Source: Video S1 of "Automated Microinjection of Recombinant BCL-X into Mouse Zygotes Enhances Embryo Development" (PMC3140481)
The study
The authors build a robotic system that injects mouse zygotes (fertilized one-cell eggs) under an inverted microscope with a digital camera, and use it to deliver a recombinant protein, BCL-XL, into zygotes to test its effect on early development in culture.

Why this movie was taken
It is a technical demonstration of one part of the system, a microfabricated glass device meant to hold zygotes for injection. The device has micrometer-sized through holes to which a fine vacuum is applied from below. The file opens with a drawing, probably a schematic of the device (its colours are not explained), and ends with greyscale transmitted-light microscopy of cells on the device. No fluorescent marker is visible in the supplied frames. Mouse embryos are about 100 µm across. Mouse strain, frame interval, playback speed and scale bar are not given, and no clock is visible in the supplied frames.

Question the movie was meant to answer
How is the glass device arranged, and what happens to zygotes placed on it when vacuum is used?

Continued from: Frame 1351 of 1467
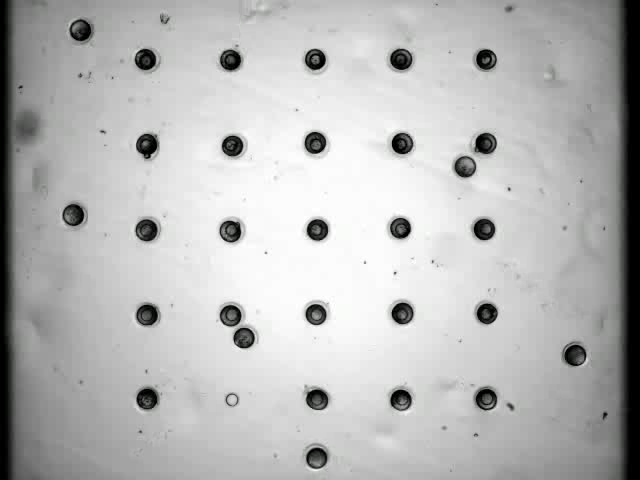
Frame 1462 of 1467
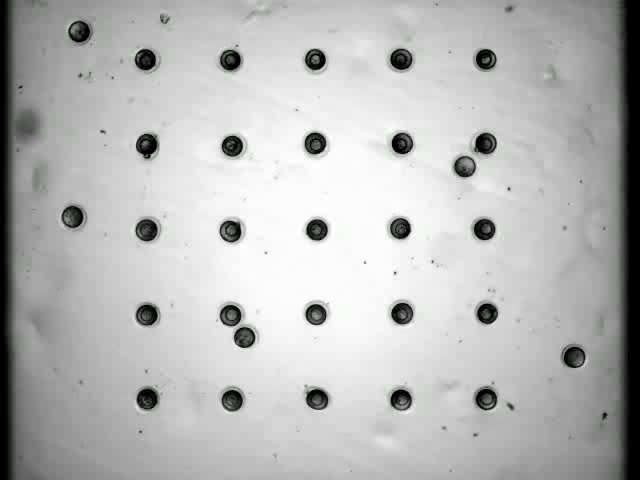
Suction fills the last open seat by frame 1378, so all 25 holes now each hold one zygote. The embryo below the array covers about 85 µm of its path in 18 frames, then the remaining 190 µm or so in only nine, speeding up as expected where flow converges on a hole. It started closer to an occupied fifth-row seat yet headed for the open one, strengthening the case that a seated zona largely plugs its hole.

Three free embryos outside the array add a second line of evidence. They keep creeping by about 4-6 µm, roughly toward the last open seat, until it is plugged; the inward creep then stops, and over the rest of the clip they shift by no more than about 4 µm, none of them clearly inward. Flow into the array therefore probably falls close to zero once every seat is sealed. The seated zygotes show no clear movement. The two extras beside filled seats barely shift, consistent with leakage or contact holding them, though they could still obstruct a needle.

Rings visible through seated cells are mostly hole rims, not evidence of pronuclei. The seated cells keep round outlines without visible rupture, but no strong surge or needle tests their hold here, and development is not followed.

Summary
A zygote is a round cell inside a tough, elastic zona pellucida, so weak suction through a hole narrower than the zona can hold it while the shell probably carries most of the load. Drawings (frames 1–397) and fabrication diagrams (frame 445) show the device. Live zygotes then drift among the seats (frames 805–1159). Surges of medium, probably stirred by a pipette, carry suspended embryos much farther than those near the glass, and none is held: even one centred on a third-row hole at frame 1063 is swept off within a few frames.

After a cut, about 29 zygotes lie scattered at frame 1162. Those nearest holes move first; distant ones stay still, then start together around frames 1240–1265. They move in different directions toward open holes, and a thirtieth enters from outside the view, so 24 of 25 seats are filled by frame 1351 and the last by 1378. Filled seats seem to stop competing, so later embryos go to open ones, and free embryos outside the array stop creeping inward once the last seat is plugged. Five zygotes remain unseated. Seated cells stay round without visible rupture.

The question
The movie answers both parts, the first clearly. Frames 109–445 show a glass plate with a five-by-five grid of holes in a recess, a PDMS spacer enclosing a shared chamber over a glass base, and a side port for vacuum. For the second, frames 1162–1378 show scattered zygotes drawn individually onto all 25 seats, while frames 805–1159 show uncaptured drifting.

The answer to the second part is partial: the vacuum is never marked on or off in the live footage, so its onset and any increase are inferred from how the embryos move; the comparison crosses a cut, and elapsed time is unknown. Nothing here shows how firmly embryos are held during injection, whether they can be released, or whether they develop normally.

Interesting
First, one embryo per hole appears self-limiting: late zygotes pass filled seats and enter open ones, and inward creep outside the array stops when the last seat fills. The zona probably seals the rim. I am confident of the behaviour, less of how tight the seal is. Tracer beads could measure leakage at filled seats, including those with an extra embryo beside them.

Second, the same zygotes grow darker in their outer part when they become seated, while those left unseated hardly change (frames 1162 and 1462). Their outlines, about 63 µm across, do not widen, so flattening is not shown. The hole beneath probably alters refraction, but suction could also draw zona into the opening. My confidence in a cell change is low. Focus stacks before, during and after vacuum would separate these, and culture afterward would test for harm.

Third, several free zygotes sit off-centre in their zonae (frames 889 and 1060), some with a probable polar body in the gap. Gap size and cell position could affect how near suction or a needle comes to the membrane. I am moderately sure of the asymmetry, which gravity or viewing angle could exaggerate. Imaging single zygotes while rotating them would test it.

